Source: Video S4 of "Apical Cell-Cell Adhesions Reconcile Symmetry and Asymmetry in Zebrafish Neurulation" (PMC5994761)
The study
The authors follow apical polarity and adhesion proteins in the zebrafish neural tissue as it passes from neural keel to neural rod to neural tube, using immunostaining, electron microscopy, mutants, inhibitors and live imaging.

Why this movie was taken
It is the live view of one adhesion protein, to complement fixed stages. The embryo is double transgenic, Tg(HSP70:N-Cad wt-GFP) and Tg(HSP70:ZO-1.1-mCherry), with no mutation or drug mentioned. Only the green channel is shown: wild-type N-cadherin fused to GFP, expressed from a heat-shock promoter. The red ZO-1 channel is shown in other videos. Single panel, hindbrain rhombomeres 5 and 6, from the 8-somite to the 14-somite stage. One frame per minute; the printed clock runs from 00:00 to 299:00 (read as min:s). Field 105 × 105 µm; no scale bar. The plane of view and the anterior-posterior direction in the frame are not stated.

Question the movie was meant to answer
Where is N-cadherin-GFP in the cells and across the tissue, and does its distribution change over this period, and if so how?

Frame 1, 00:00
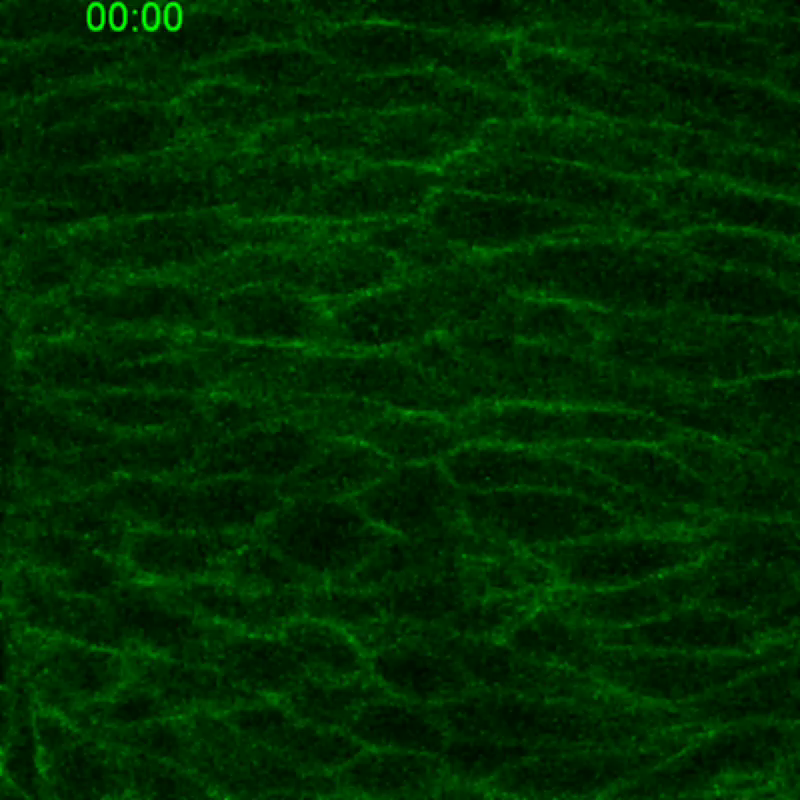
The hindbrain is at the neural keel stage, a solid rod of progenitors with no lumen, and its cells carry N-cadherin along most of their surface with no continuous apical band yet. In zebrafish, the left and right halves of the neural plate converge and their cells meet and interdigitate across the midline. Later, polarity proteins and junctions gather there, many cells divide across the midline, and a lumen opens. N-cadherin bridges neighbours by binding its counterpart on the next cell and links through catenins to actin, so its placement shows where cells can grip each other.

Here N-cadherin-GFP outlines long, narrow cells with dark interiors, most of them stretched across the field, which is probably the mediolateral axis. The long lateral contacts are marked thinly and unevenly. Near the middle, short oblique contacts join them in a broken zigzag, probably where cells from the two sides meet and overlap. These contacts are little brighter than the lateral ones. A few rounder outlines could be cells preparing to divide or cells cut at another angle.

Because a heat-shock promoter drives the fusion, overall brightness does not report endogenous expression. The informative readout is whether N-cadherin redistributes within cells, especially toward the midline.

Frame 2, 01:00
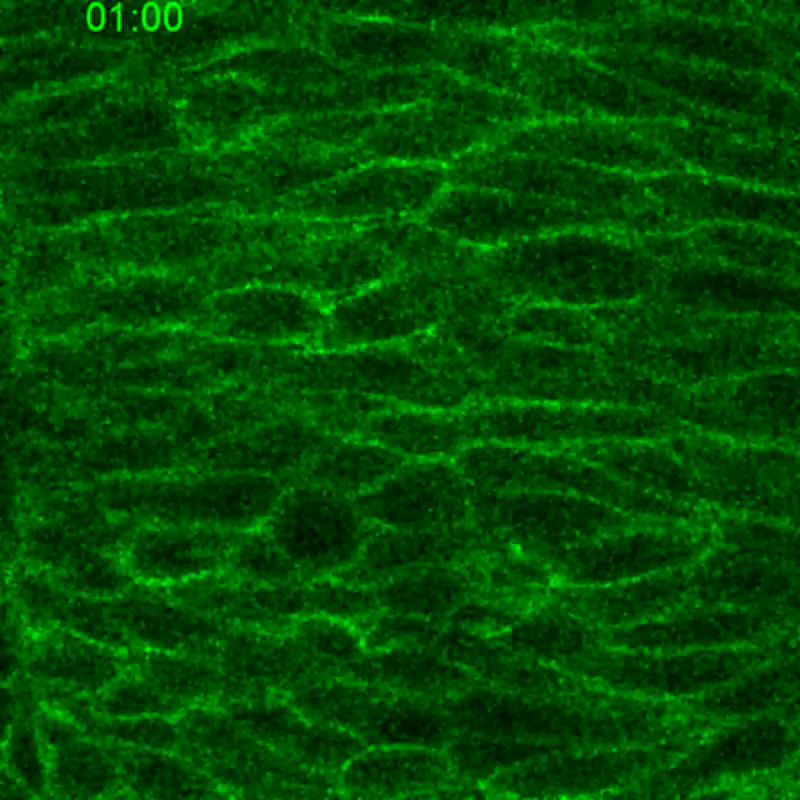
Over this minute the keel keeps the same organisation: elongated progenitors still hold each other through N-cadherin along their flanks, joined near the middle by the same broken zigzag of oblique contacts. Most of these contacts can be matched between the two frames, and none shows a selective gain toward the midline. N-cadherin-GFP looks brighter everywhere at once, including the haze inside cells. One minute is too short for the tissue to make, fold and deliver that much new cadherin, so this is more likely a change in imaging depth or signal level than recruitment to junctions.

One cell just to one side of the middle now shows a clearer round, dark profile about 10 µm across, with patchy N-cadherin around it. It could be a progenitor rounding up for mitosis, but it was already fairly rounded at the start, and a slight focal shift through a cell body or its nucleus would look the same. A division would have to follow to settle it.

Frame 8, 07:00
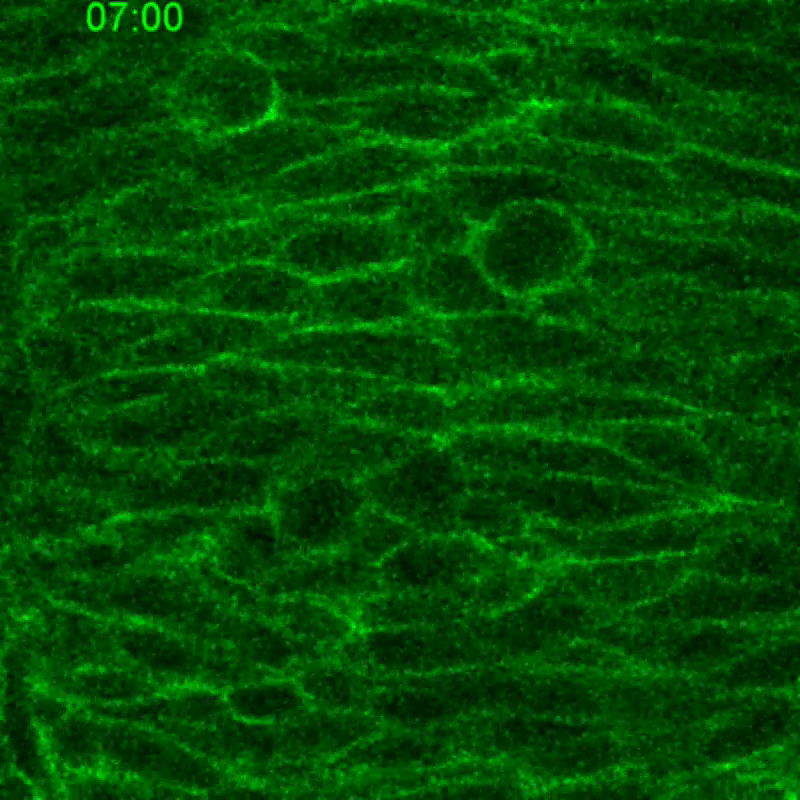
A progenitor just to one side of the middle rounds up, almost certainly to enter mitosis. Over six minutes its lens-shaped body, stretched along the same axis as its neighbours, shortens and widens steadily into a circle about 15 µm across. In other cells, mitotic rounding comes from a stiffening actomyosin cortex and rising internal pressure, and that is probably what drives it here. N-cadherin stays around the whole outline, with a stronger patch on the side facing the middle, so the cell appears to round without losing its contacts.

A second rounded cell, farther from the middle, was already partly outlined and now has a bright N-cadherin arc on its middle-facing side; this could be a local contact or overlapping membranes. Neither cell has divided yet. The 10 µm dark profile noted earlier has barely changed and has no crisp membrane ring, so it is more likely a nucleus or interphase cell body. Elsewhere, contacts shift slightly, but N-cadherin shows no continuous midline enrichment.

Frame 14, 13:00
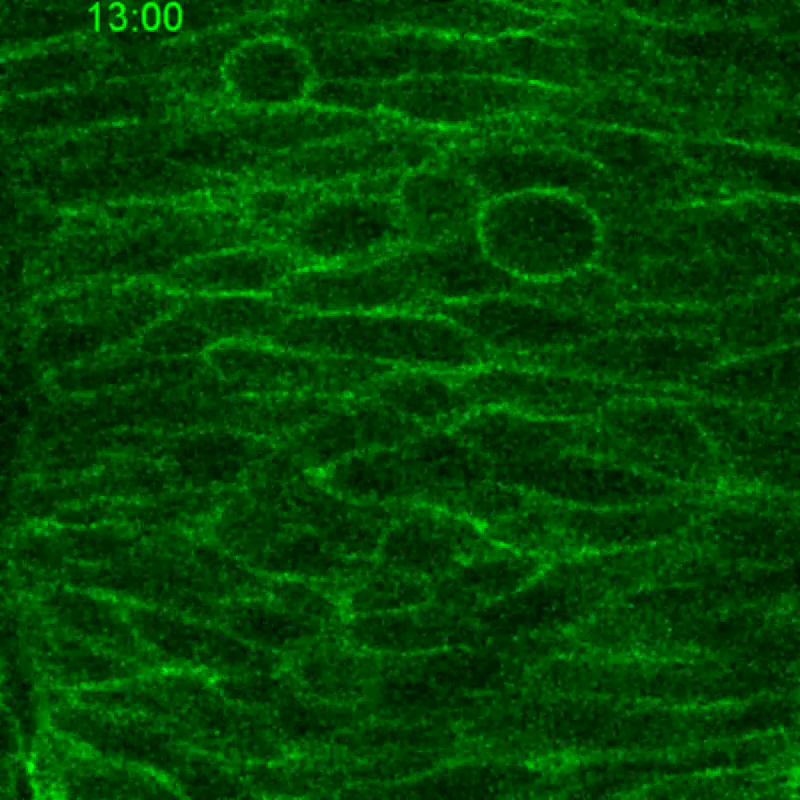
The rounded progenitor beside the middle now begins to stretch, probably entering anaphase. It stays nearly circular until about 11:00, then over two minutes lengthens to about 16 µm along its neighbours' long axis and narrows to about 12 µm across it. Spindle elongation in anaphase, with pole-ward cortical relaxation, would produce this fast change after a slow round phase. No furrow is visible yet, but if it divides along this axis, the daughters will lie side by side mediolaterally, as in the midline-crossing divisions known from the zebrafish keel.

N-cadherin stays around the whole outline and is now more even: the middle-facing patch has faded, so it was a passing contact rather than stable polarity. The second cell completes its N-cadherin ring by about 09:00 and shifts roughly 5 µm toward the middle, consistent with mitotic rounding. The 10 µm dark profile fades without dividing in view. Interphase cells still show no continuous midline enrichment.

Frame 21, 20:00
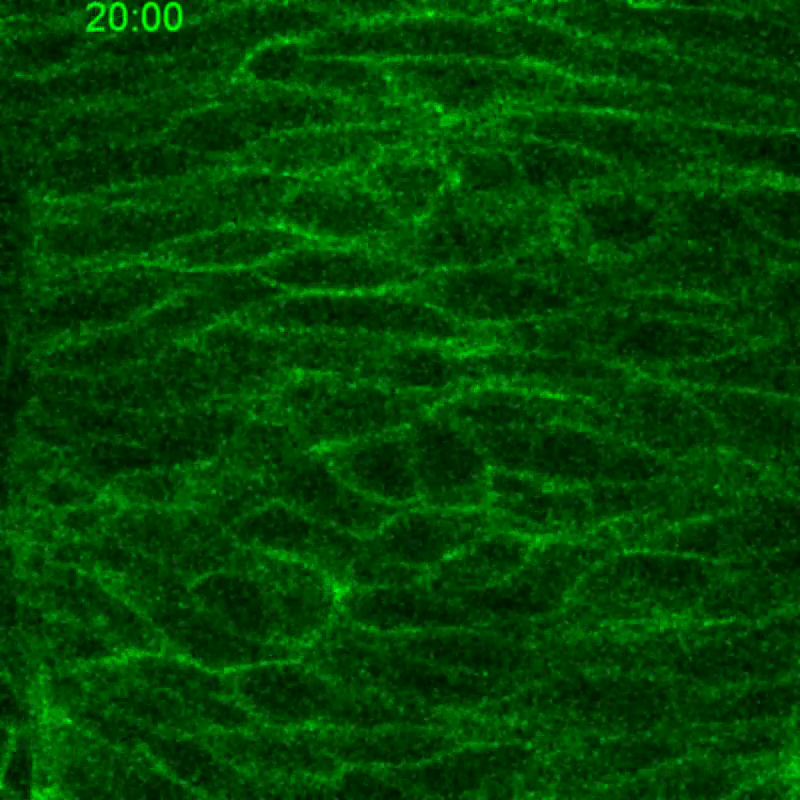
The progenitor beside the middle almost certainly completes division. Its stretched outline breaks up at 14:00, and by 15:00 a smaller round cell, about 11 µm across, occupies its side away from the middle. The furrow itself is not caught, and the sister, expected toward the middle, is not clearly resolved, perhaps because it lies at another depth. From 16:00 to 19:00 the visible daughter carries a strong N-cadherin patch facing the middle, probably where it meets its sister or another neighbour. By 20:00 its outline has blurred, so the patch's persistence is uncertain. In other zebrafish studies, midline-crossing divisions concentrate the polarity protein Pard3 near the cleavage site; N-cadherin could be gathering similarly.

The second rounded cell gives way to a narrow, open profile by 16:00, through division, re-elongation or depth change. Nearer the middle, another cell bulges, with bright N-cadherin at a tip contact already present at 13:00. Elsewhere, elongated cells keep their lateral N-cadherin, still without a continuous midline band.

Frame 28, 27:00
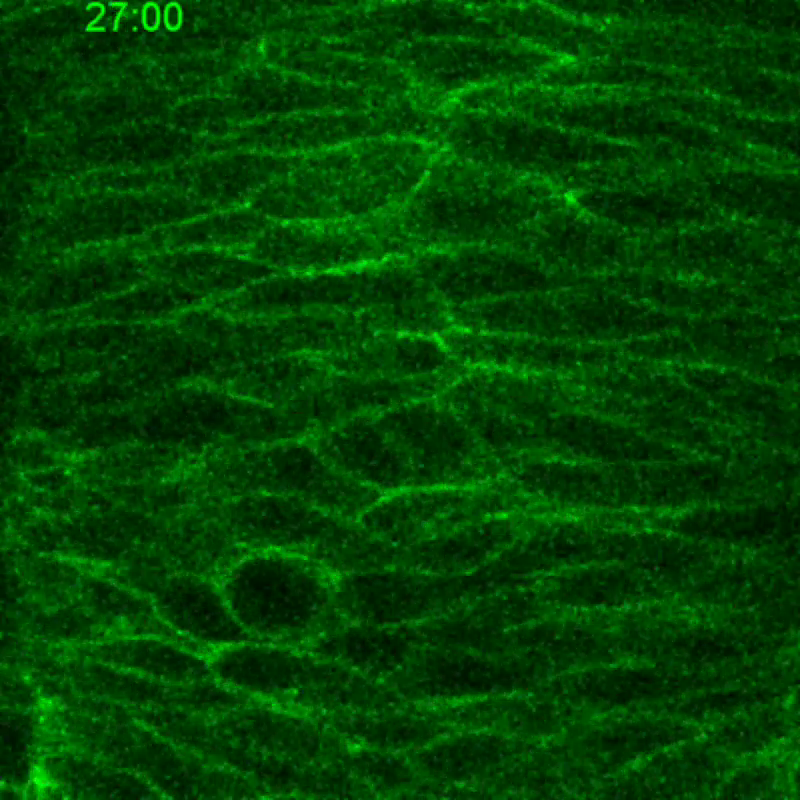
The bulging cell noted at 20:00 rounds up, very probably for mitosis. Still broad and incompletely outlined at 22:00, it has a nearly closed N-cadherin ring by 24:00, then changes from an oval to a near-circle about 14 µm across. Its bright middle-facing contact persists through rounding, so the cell probably keeps a grip on neighbours while its cortex reorganises. It has not divided.

Beside the middle, a small rounded cell, possibly the earlier daughter, gives way to a long, tapered profile with a blunt end toward the middle. That end carries a curved N-cadherin contact, continuous from 21:00, consistent with a cell re-elongating while anchored there, though a depth change could contribute.

Nearby, a diffuse N-cadherin patch resolves between 25:00 and 27:00 into a short contact crossing the cells' long axis. Cells from the two sides may be consolidating end contacts here, but these remain separate segments, lateral N-cadherin persists, and no continuous midline band has formed.

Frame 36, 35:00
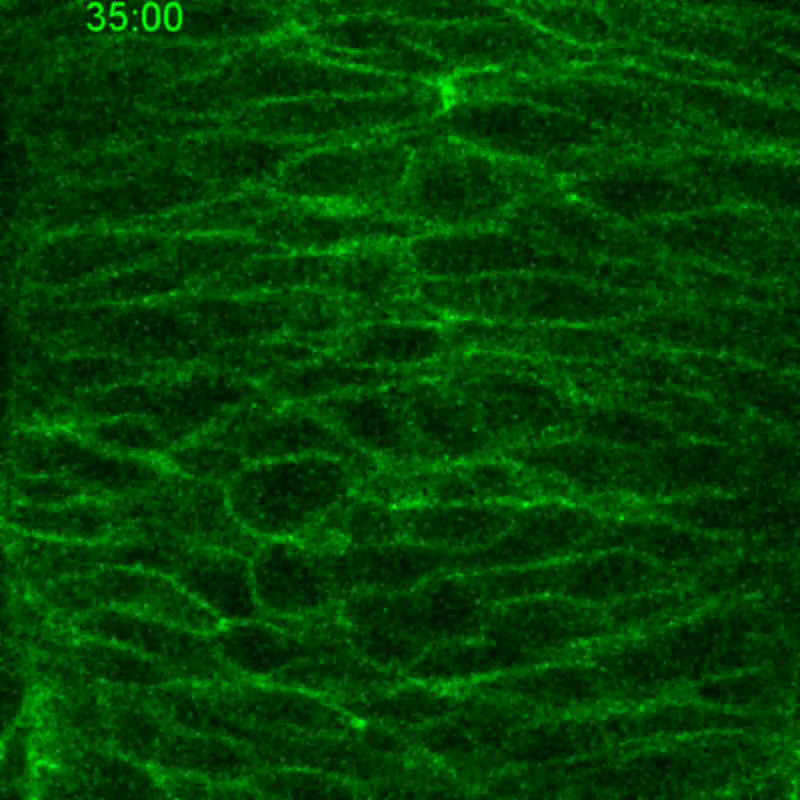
The progenitor that rounded by 27:00 leaves its round phase and very probably starts to divide. It stays circular until 32:00 while shifting about 3 µm toward the middle, then by 34:00 stretches along its neighbours' long axis to about 14 by 12 µm. One minute later N-cadherin outlines a smaller profile, about 11 µm across, on its side away from the middle. This is probably one daughter; a darker profile toward the middle could be the sister, but no furrow is resolved. As in the first division, N-cadherin remains at the outline throughout, so dividing cells probably keep contact with neighbours.

Just beside it, another cell swells into an N-cadherin-lined oval between 32:00 and 35:00, possibly the next to enter mitosis.

At the middle, one junction condenses into a compact, bright N-cadherin patch by 34:00–35:00, perhaps as several cell ends converge. The curved end contact nearby becomes shorter and fainter, however, so midline gains remain local, not a continuous band.

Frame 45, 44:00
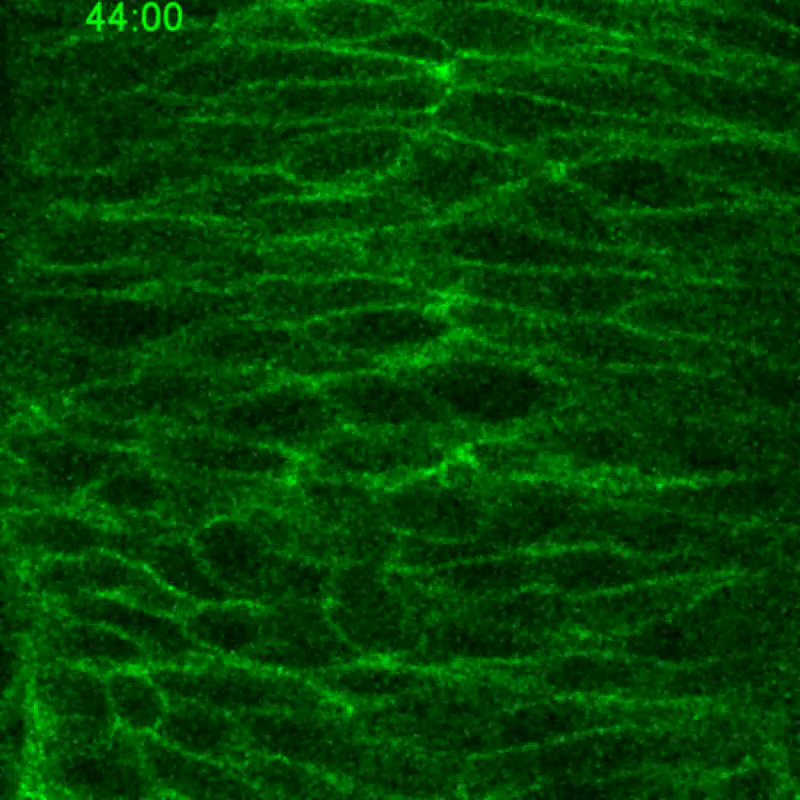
N-cadherin now accumulates at several separate contacts lined up along the middle, the clearest sign yet of midline gain. The compact patch noted at 35:00 persists. A weaker junction farther along the same line grows into a broader patch by 44:00, and a third condenses from about 40:00 around a small dark profile, perhaps a cell tip cut across. Opposing cell ends are probably consolidating adhesion here, but gaps remain and lateral N-cadherin persists.

The division noted at 35:00 gains support. The small daughter moves about 9 µm away from the middle, while the darker profile on its midline side becomes a clear round outline from 38:00 to 41:00, then fades. These are probably sisters separating mediolaterally, although the inner one could be another mitotic cell.

The oval neighbour becomes rounder at 36:00, then smaller and closer to the middle by 38:00. N-cadherin brightens on its side away from the middle by 40:00 and remains as a patch there. Division or depth change could explain the shrinkage, and the patch shows that strong contacts are not exclusive to the midline.

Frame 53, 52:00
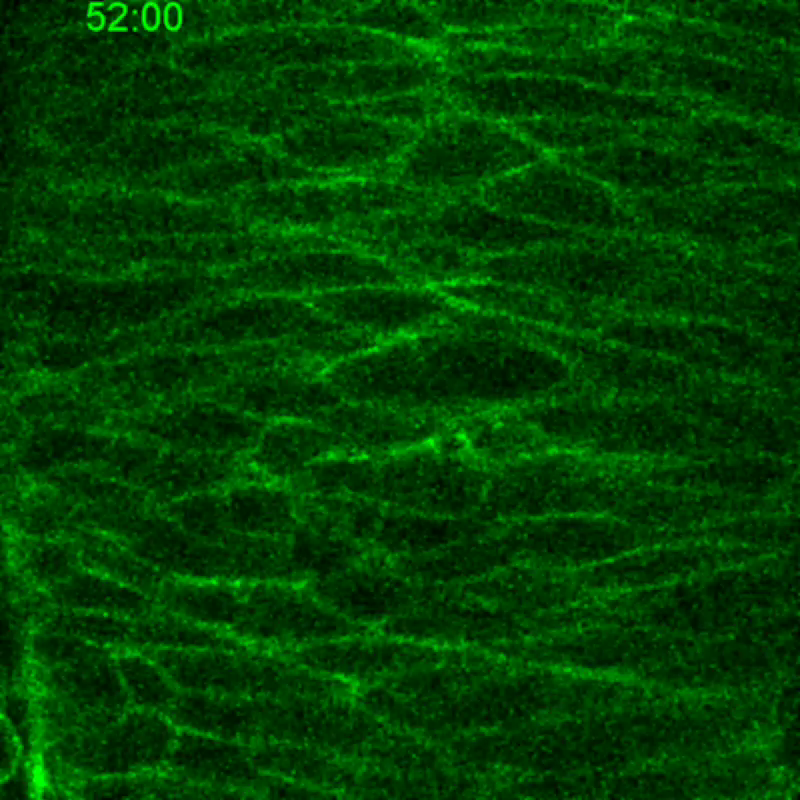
Midline N-cadherin is still being remodelled rather than locked into a belt, and the three contact sites noted at 44:00 now diverge. The compact patch stays bright until about 48:00, then spreads into a fainter, diffuse junction. The middle site opens into a pair of oblique linear contacts, while the third remains strong around its small dark profile. Cell ends are probably still exchanging partners, although depth shifts could alter the brightness too. This weakens my reading of a steady midline gain at 44:00.

The third site also joins a lateral contact that sharpens into a nearly continuous bright line by 51:00, so adhesion is strengthening along flanks as well as at tips. Between these sites, a large progenitor becomes clearly outlined as a lens about 30 µm long, straddling the presumed midline, consistent with cells still interdigitating across it.

Small round profiles, about 7 µm wide, appear to one side from 48:00 and shift or blur within minutes. They could be daughters or cross-cut processes; no division is resolved.

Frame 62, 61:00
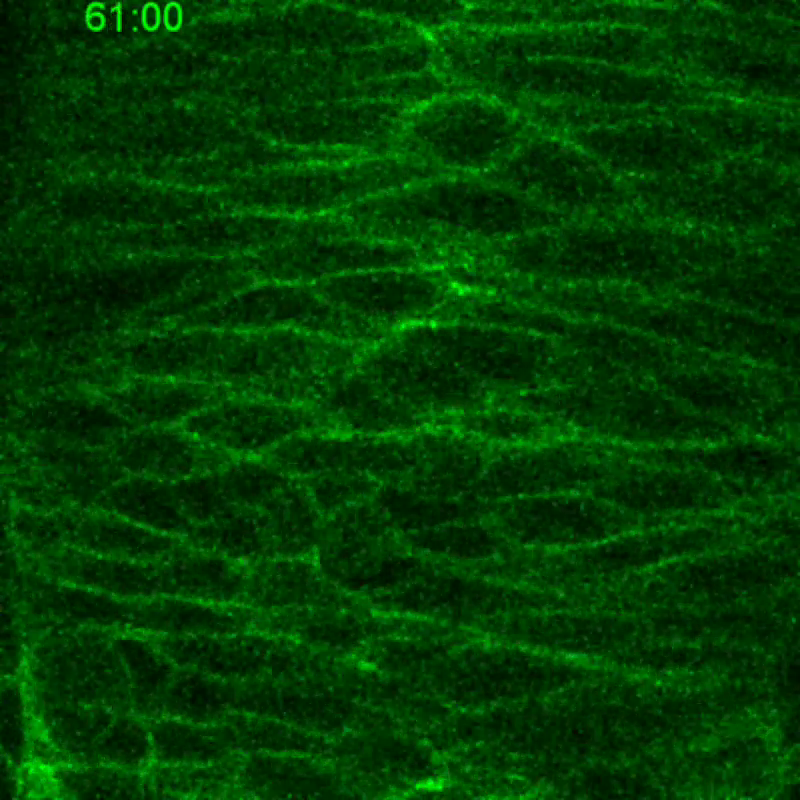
N-cadherin contacts along the midline keep being rebuilt, around cells whose outlines change within minutes. Next to the junction that had become diffuse at 52:00, a progenitor with an open, angular outline gains a nearly closed N-cadherin ring at 60:00–61:00, now an oval about 13 by 10 µm. It does not become circular, so this could be the start of mitotic rounding, or only the imaging plane meeting a wider part of the cell; a true circle or a division would have to follow.

That junction sharpens into a short line running along the presumed midline, joining several cell ends. The paired oblique contacts gather again into a bright patch, whereas the third site loses its compact focus after about 56:00 and merges into the long lateral contact. Cell ends probably keep exchanging and re-forming adhesions, and no continuous band has appeared.

To one side, a small rounded cell becomes a pointed lens as its outer tip advances roughly 10 µm away from the middle, while its inner end stays near that lateral contact. A daughter re-extending after division would do this, but its birth was not resolved.

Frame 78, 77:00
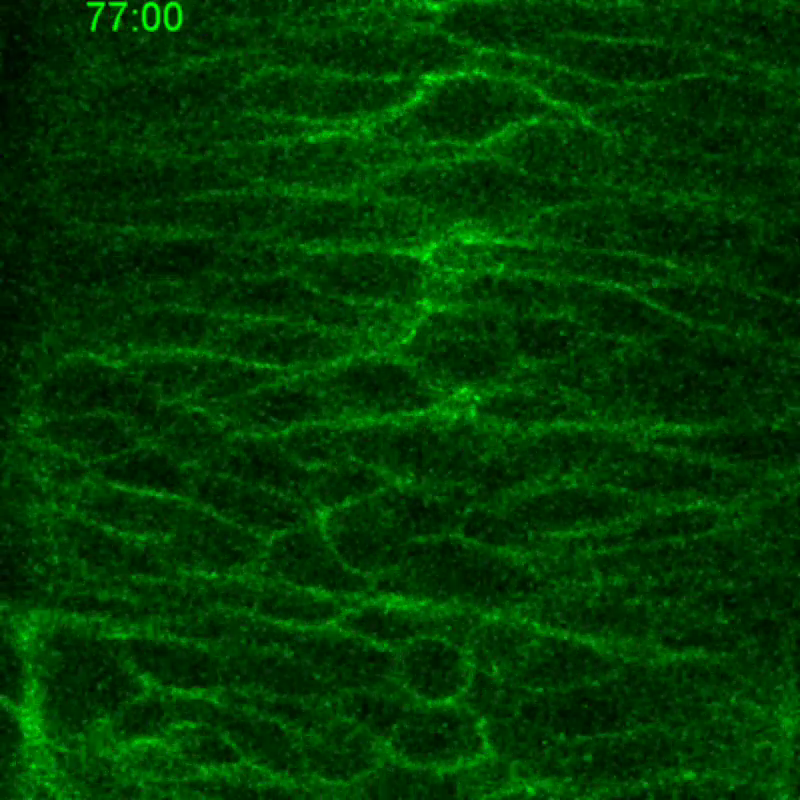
The midline begins to behave as a shared adhesive interface: N-cadherin-rich cell ends that were separate patches at 61:00 link up between 66:00 and 72:00 into one line about 15 µm long, running across the cells' long axis. It stays, slightly kinked, to 77:00. Opposing cell ends are probably aligning and pooling N-cadherin there, which outlasts the earlier fluctuations. The third site regains a bright patch by 74:00, but gaps and strong lateral contacts remain.

Divisions continue close to the midline. One progenitor is a ring about 14 µm across at 66:00–69:00, with a bright N-cadherin focus on its midline-facing side; it broadens by 72:00 and is replaced by 73:00 by two smaller round profiles side by side, very probably daughters. The one nearer the midline still carries the strong contact, so this grip appears to pass through division to one cell. A neighbour rounds by 72:00, stretches mediolaterally by 74:00, and leaves a profile about 10 µm wide by 75:00–77:00. N-cadherin outlines both throughout.

The oval cell at 61:00 opens into a pointed lens by about 69:00 without dividing, so that outline was more likely a change of shape or depth than mitotic rounding.

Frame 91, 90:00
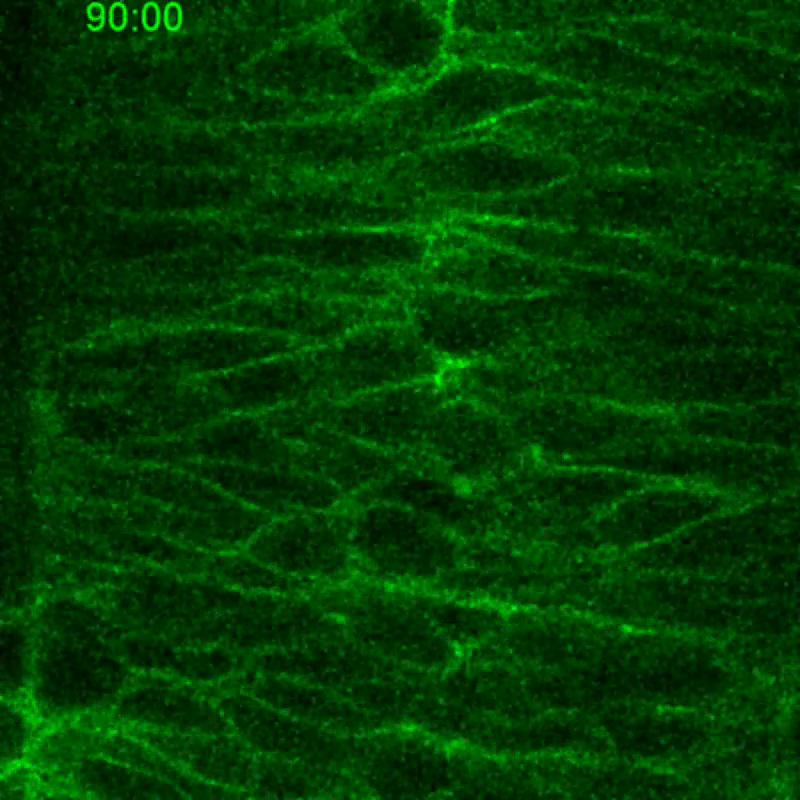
N-cadherin is gathering into compact junctions along the midline, but still as a row of separate foci. The clearest is the third site: a diffuse patch until about 84:00, it condenses by 88:00 into a bright star where several cell ends converge. Cells are probably pulling their tip contacts together, perhaps by actomyosin tension. The line I called lasting at 77:00 is not: it blurs, partly re-forms and is fainter by 90:00, so this interface is still labile.

The two round profiles at 77:00 lose their outlines by about 84:00, and a small Y-shaped N-cadherin contact stands near their inner edge by 86:00. Re-elongating daughters could leave such a shared anchor, though depth change is possible.

Another progenitor beside the midline is round by 88:00, about 12 µm across, with its strongest N-cadherin on the midline-facing side; mitosis is likely. Elsewhere, the curved end contact sharpens until 81:00, then dissolves, and two rounded profiles sharing a contact lie there at 90:00, their origin unresolved. Lateral N-cadherin persists.

